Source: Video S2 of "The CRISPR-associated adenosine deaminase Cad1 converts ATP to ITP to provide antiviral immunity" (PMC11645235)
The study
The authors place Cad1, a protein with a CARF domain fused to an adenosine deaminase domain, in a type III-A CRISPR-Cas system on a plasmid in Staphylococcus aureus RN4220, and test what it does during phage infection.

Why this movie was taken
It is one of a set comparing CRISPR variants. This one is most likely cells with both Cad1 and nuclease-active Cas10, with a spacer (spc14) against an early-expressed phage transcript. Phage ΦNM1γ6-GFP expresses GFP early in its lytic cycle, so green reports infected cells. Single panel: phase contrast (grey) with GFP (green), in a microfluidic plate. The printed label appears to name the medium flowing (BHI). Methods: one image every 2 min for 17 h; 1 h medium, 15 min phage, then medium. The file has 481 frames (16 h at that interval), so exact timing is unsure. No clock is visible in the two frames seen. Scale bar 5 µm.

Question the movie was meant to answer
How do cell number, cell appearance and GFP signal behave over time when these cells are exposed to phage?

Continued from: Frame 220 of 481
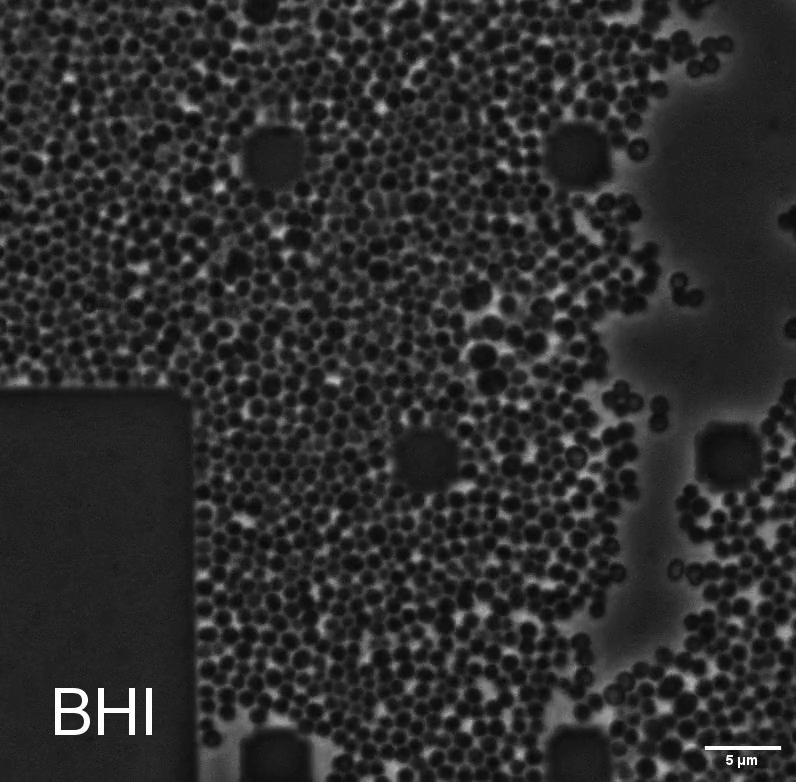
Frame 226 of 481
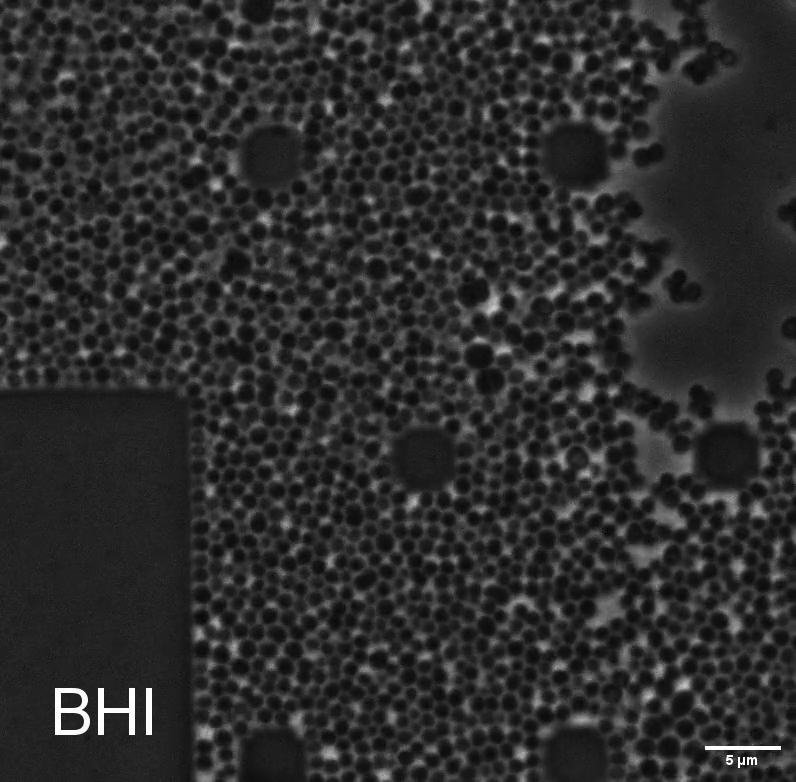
The GFP-negative population closes most of the right-hand channel, so the central sheet and right-hand colony become nearly continuous. In about 12 min the cells fill a gap roughly 5 µm wide. They advance from both margins, touch first partway down, then fill the lower pocket almost at once. Local division alone could hardly do this, so growth pressure across both packed colonies probably drives it. Above, cells gather beside the right-hand pillar until they bridge to it, trapping a small pocket, while the broader upper margin advances much less. Cells also fill the spaces beside the bottom pillars.

The large, dark cells and the ring-like cell stay single and nearly stationary as neighbours pack around them, as if wedged. At the upper margin, other ring-like cells turn dark, one within about a frame, which favours focus or height over lost cytoplasm as the cause of that look.

No cell shows GFP about 100 min after the infected one vanished, so infection still shows no spread.

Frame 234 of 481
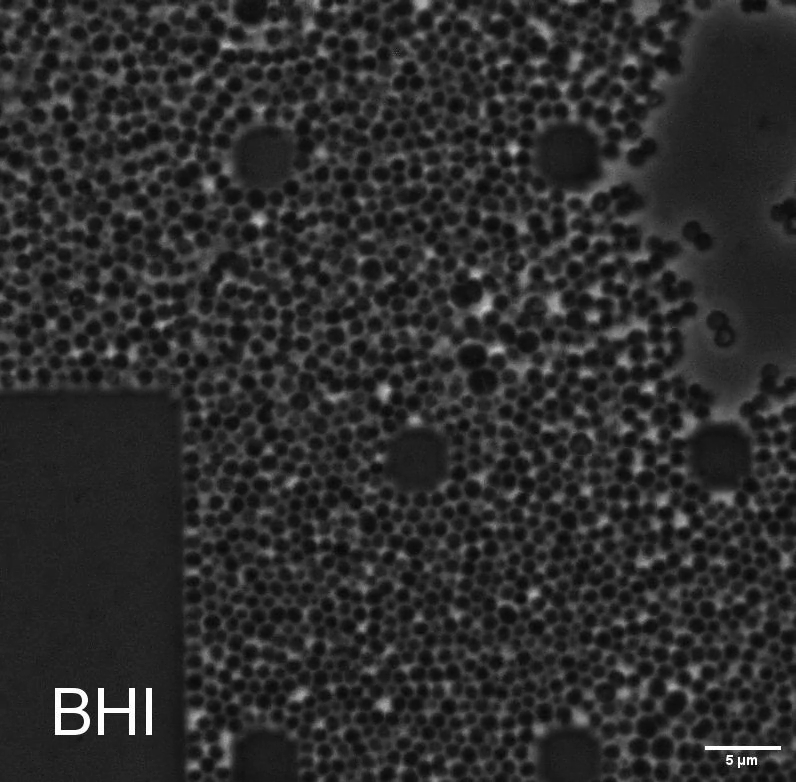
The GFP-negative population seals the right-hand channel, and its continued growth now pushes into the last open area at the upper right. The pocket beside the right-hand pillar fills within about 4 min, joining the central sheet to the right-hand colony. At about the same time, the free margin above it bulges outward by 3-4 µm and swallows a loose clump, then slows. Pressure from enclosed, dividing cells is probably being relieved where space remains, although cells drawn in from outside the view may contribute. The margin beside the upper pillar barely moves, so relief is uneven.

Two loose pairs arrive in the open area within about 2 min, too fast for growth and consistent with flow. Both first look ring-like, but one soon turns dark, again favouring height or focus over lost cytoplasm. The ring-like cell near the central pillar and the large, dark cells remain undivided.

No cell shows GFP nearly two hours after the infected one vanished. Phage spread is therefore still not evident, but this does not distinguish immunity from little exposure or wash-out.

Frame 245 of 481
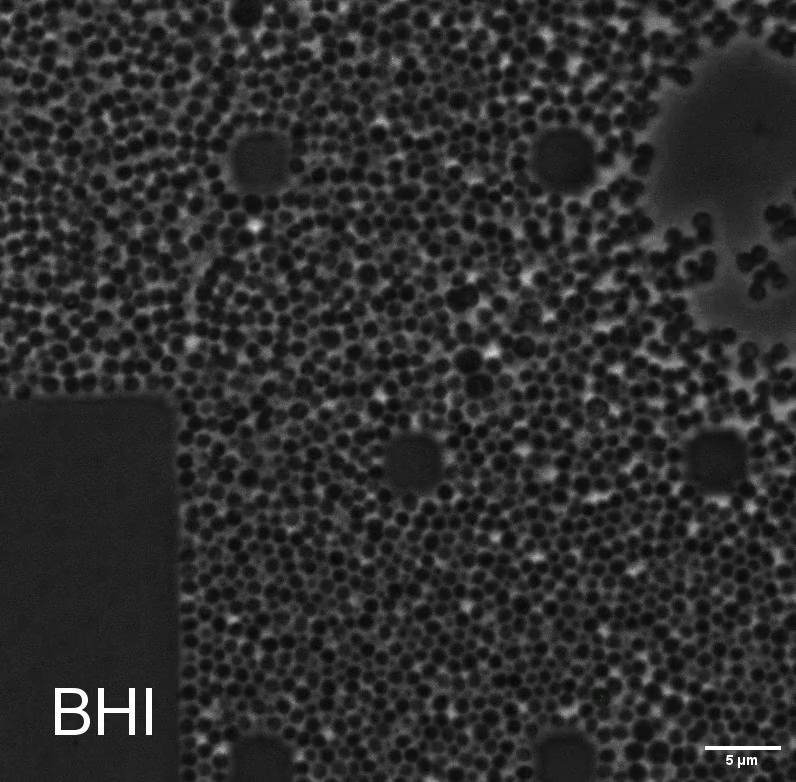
The GFP-negative population keeps relieving its crowding into the last open area, now closing it mainly from above and below. Over about 22 min, cells cover the upper edge and the lower front advances roughly 4 µm from the right-hand pillar, while the margin beside the upper pillar barely moves. Cells inside the sheet follow: a ring-like cell between the central and right-hand pillars is carried about 3 µm toward the gap. This supports division pressure moving the packed layer, though entry from outside probably adds cells too. The large, dark cells hold their place against the pillars as neighbours slide past, strengthening the case that they are wedged.

Loose pairs and clumps appear in the gap and shift over minutes, faster than division alone allows, so flow probably delivers some; others are absorbed by the advancing margin.

No cell shows GFP over two hours after the infected one vanished. The host population expands without visible phage spread, but this still cannot separate Cad1 from Cas10 activity or low exposure.

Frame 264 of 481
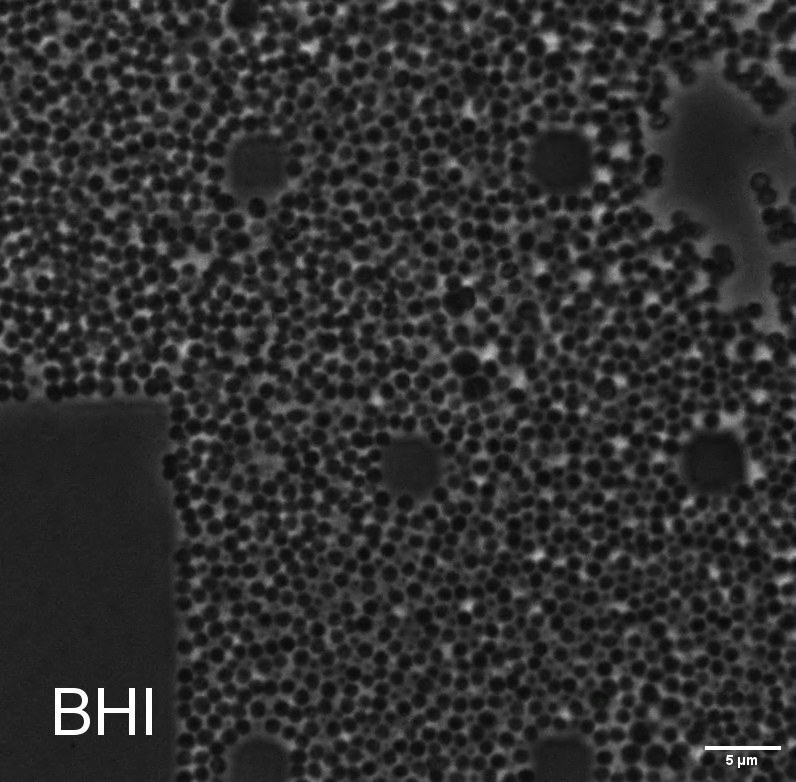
The GFP-negative population is now jammed around the pillars. Over about 38 min it roughly halves the last open area, which shrinks to a narrow channel while cells close in from above, below and the right. The margin beside the upper pillar hardly moves. Gaps near the right-hand pillar close by mid-interval, and the ring-like cell nearby drifts only 1-2 µm, then almost stops. At the hourly doubling seen earlier, the field should have overflowed, so cells are probably leaving the view, slowing their growth, or both.

Pressure shows at the chamber block: about midway through, a cell indents its edge near the corner and stays there, probably forced into or under the soft wall by growing neighbours. In the open area, loose groups briefly bridge the gap and then separate, so contact there is not yet stable packing.

The large, dark cells remain wedged and undivided. No cell shows GFP about three hours after the infected one vanished, so infection still shows no spread.

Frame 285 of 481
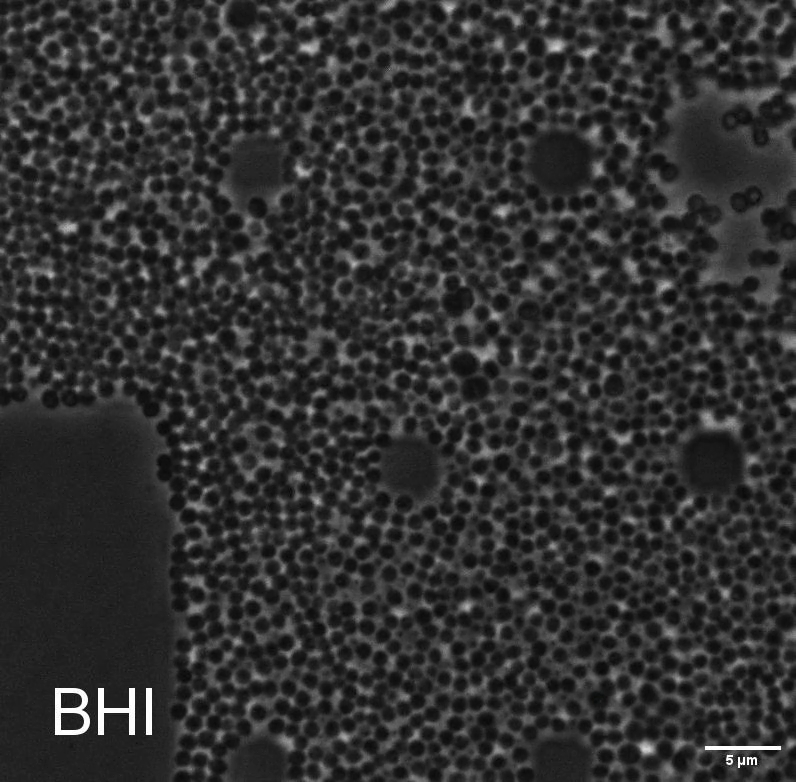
The GFP-negative population stays jammed, and its pressure is now deforming the chamber itself. Over about 42 min the cells close the last open area only modestly. The upper and lower fronts gain roughly 1-2 µm each, and cells beside the upper pillar mostly fill gaps behind the margin. With hourly doubling the area should have filled, so division is probably slowed by crowding, or growth is relieved by cells leaving the view.

At the chamber block, a cell reaches the corner within the first 15 min or so and stays, joining the earlier indentation. Neighbours follow the receding edge, leaving the corner rounded. This strengthens the case that growing cells push into or under the soft wall.

A ring-like foursome appears in the open area between sampled frames, probably delivered by flow, then lingers and shifts.

The large, dark cells remain wedged and undivided. No cell shows GFP over three and a half hours after the infected one vanished, so phage spread is still not evident, for reasons this movie cannot assign to Cad1.

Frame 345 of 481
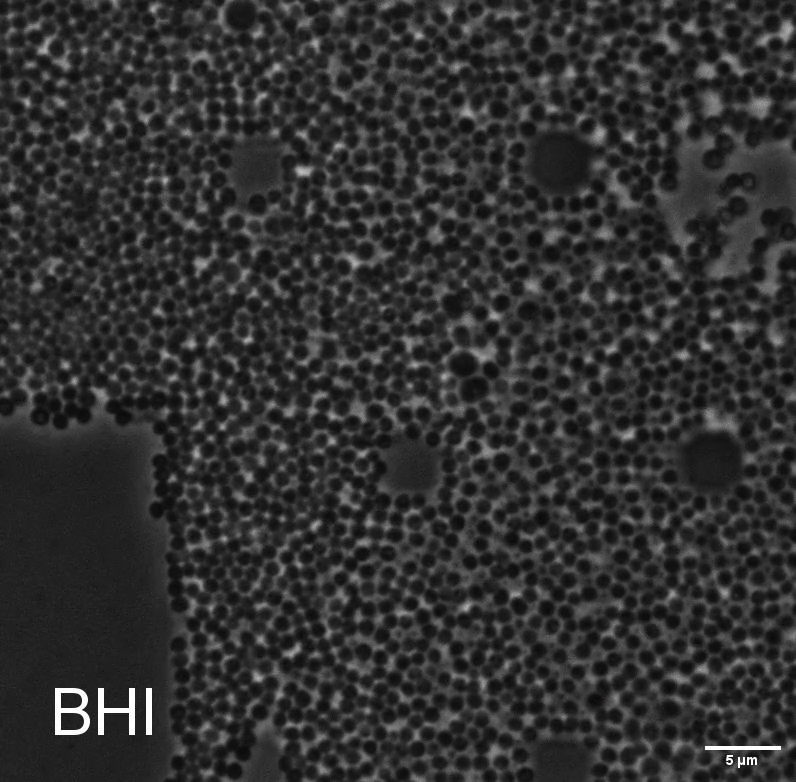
The GFP-negative population passes from jammed to essentially arrested. In the first 40 min or so packed cells still shift a little; after that most keep the same neighbours and positions to the end of the two hours. If cells were still dividing and pushing the excess out of view, neighbours would keep changing, so growth has probably stopped rather than being balanced by outflow. Lack of room, nutrients or oxygen could each be limiting.

The last pressure goes into the chamber walls more than into open space. Cells from above advance roughly 3 µm into the last open area, mostly in the first hour, and then nearly stop, while its left and lower margins barely move. At the chamber block, a row of cells pushes about 1 µm into the upper edge within the first 40 min and stays there, and cells encroach on the lower-left pillar, narrowing it to a wedge. Wall deformation therefore ends at about the time rearrangement does.

In the open area, a ring-like pair is replaced by a loose foursome; it may have divided, which would argue against lysis, but another pair could have joined it.

Two large, dark cells remain wedged, while the one above them now looks smaller. No cell shows GFP more than five hours after the brightly infected one was lost, so phage spread remains absent in this view.

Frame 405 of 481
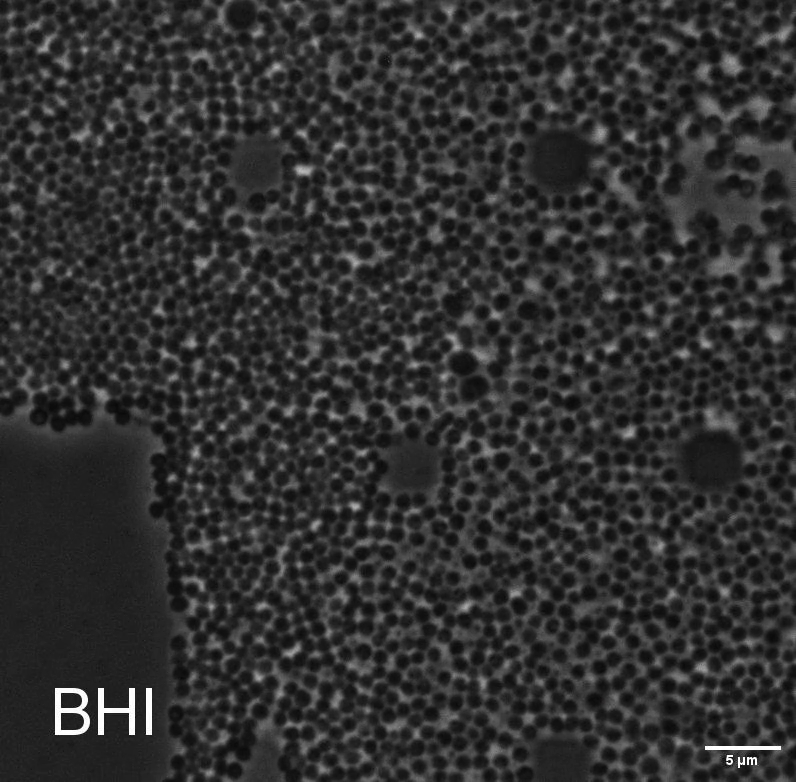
The GFP-negative population stays arrested. Over about two hours most cells in the packed layer keep the same neighbours, including the grid-like patch beside the upper-left pillar, and the number in view does not rise. Brisk division with outflow would shift neighbours, so this strengthens the case for stopped growth. Dense packing probably limits nutrients, oxygen or room to expand despite flowing BHI, but the movie cannot say which. The chamber block also shows little further indentation, consistent with pressure no longer building.

The main change is at the last open area, where cells join across its lower part within the first hour and cut off a small pocket. Unlike earlier brief contacts, this bridge persists, while the left margin barely moves.

Cells stay dark and intact, with no widespread lysis, and the two large cells remain wedged. None shows GFP more than seven hours after the brightly infected one was lost, though slow-growing cells generally support phage poorly, so this late silence is weaker evidence of immunity.

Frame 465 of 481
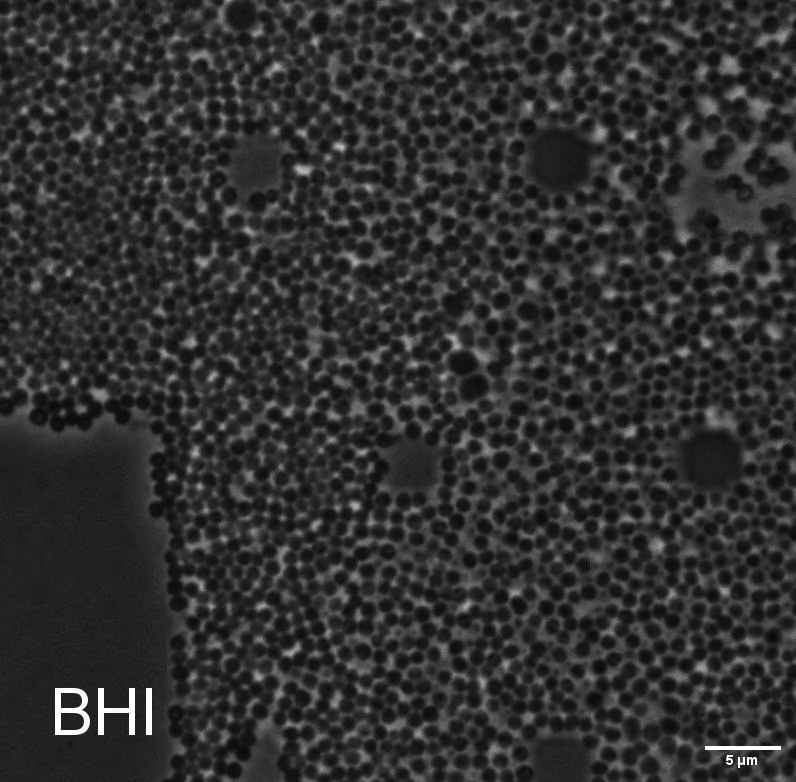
The GFP-negative population has effectively stopped growing. Over about two hours, most packed cells keep the same neighbours, including those around the pillars and in the grid-like patch. A balance of division and outflow should keep reshuffling them, so this strengthens the case for growth arrest. Nutrients, oxygen or room could each be limiting, and very slow division remains possible. The chamber block is not visibly indented further.

Only loosely held cells at the last open area still rearrange. A small group near its upper right becomes more crowded within the first 40 min or so, by division or arrival, then changes little. The bridge beneath the pocket holds. A ring-like cell persists among dark neighbours there, and its pale centre could reflect height or altered cytoplasm.

There is no widespread lysis, and the two large cells remain intact. No cell shows GFP more than nine hours after the infected one vanished, but in a non-growing population this adds little evidence for immunity and none that isolates Cad1.

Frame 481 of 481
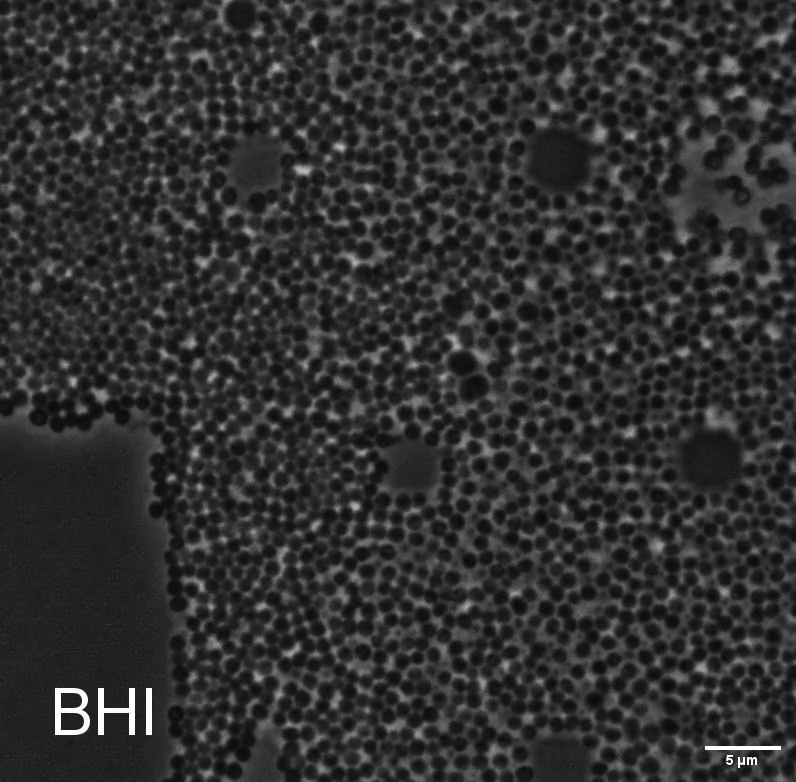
The GFP-negative population remains growth-arrested and intact to the end. Over the last half hour or so, packed cells keep their neighbours, the chamber block is not pushed in further, and the bridge below the last pocket holds. At the brisk growth rate seen earlier, many cells would have divided in this time. The ring-like cell in the pocket shifts only slightly and keeps its pale centre, so it is loosely held but shows no lysis.

Overall, a dozen or so cells slow down for a couple of hours after phage, recover, fill the chamber with help from immigrants, then stop, probably limited by crowding or nutrients. Two cells expressed early phage genes, one brightly and one faintly, and neither was seen to separate into daughters while it could be followed. The bright one was carried out of view still intact, and no spread followed over the next ten hours. That fits infections contained by CRISPR immunity. Low exposure is less likely, since nearly every cell glows in a companion movie on the same phage schedule, but it is not excluded here. The movie cannot show whether Cad1, Cas10 or both were responsible; this requires matching each companion movie to its strain.

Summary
*Staphylococcus aureus* carrying a CRISPR-Cad1 plasmid grows in BHI, meets phage at about 1 h, slows down, and then recovers. In type III systems generally, phage RNA recognition activates Cas10 DNA cutting and cyclic oligoadenylate synthesis; the latter switches on Cad1, which converts ATP to ITP [PMC12669630].

About 11 cells become 28 by 1.3 h. Over the next two hours number and cell area grow only about 1.7-fold, a doubling time over 2 h. One cell expresses GFP brightly from about 1.7 h, showing phage DNA entry and early transcription. A neighbour expresses it faintly from about 1.8 to 3.5 h. Neither separates into daughters while it can be followed. The bright signal dims, partly rebounds, and at about 5.7 h the cell is shifted about 2 µm, still intact, and lost. No neighbour clearly gains GFP.

GFP-negative cells then double about hourly and later in under 40 min, reaching about 350 by 5.8 h. Colonies merge with immigrants and nearly fill the chamber by 8.8 h. From about 10 h most packed cells keep the same neighbours. They remain dark and intact at 16 h, probably limited by room, oxygen or nutrients.

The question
The movie answers it partly. Cell number rises slowly after phage (frames 39-99), then fast until the chamber is nearly full (frames 159, 176, 216 and 264), then stops (from about frame 305). Nearly all cells stay compact and phase-dark, without widespread lysis. GFP appears clearly in two cells, bright in one and faint in the other (frames 55-107); trace signals elsewhere are near the detection limit. No second wave follows.

This fits immunity that stalls infected cells and limits spread. In a companion movie on the same phage schedule nearly all cells turn GFP-positive and most lyse within about two hours, so low exposure is a less likely explanation here, though not excluded. Missing GFP does not prove a cell was uninfected, since type III-A immunity can silence early phage expression [PMC11708336]. Separating Cad1 from Cas10 requires knowing which strain each companion movie shows, and the strain here is itself inferred.

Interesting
1. A few cells reach about 2 µm and stay undivided while neighbours multiply; two persist from about frame 189 to 481. They could reflect blocked division, DNA damage or arrest after GFP-silent infection. I am confident of the persistence, unsure of the cause. Lineage tracking with membrane, DNA and SOS reporters, plus a no-phage control, would test this.

2. Growth slows across the field for a couple of hours after phage and then recovers. The compact tetrad beside the central foursome pauses for over 2 h before one cell divides again, whereas the faint GFP-expressing cell forms a septum but stays joined. This could be temporary immune arrest with clearance in GFP-silent cells, or a reaction to the change of medium. I am confident of the slowdown, less so of the cause. Labelled phage DNA and no-phage runs could distinguish these.

3. Packed cells deform the chamber block and a pillar (frames 258-305) at about the time growth stalls. Mechanical pressure may restrict growth, but starvation or low oxygen is equally possible. I am fairly confident of the deformation. Varying wall stiffness and flow, with oxygen and growth reporters, would separate these causes.

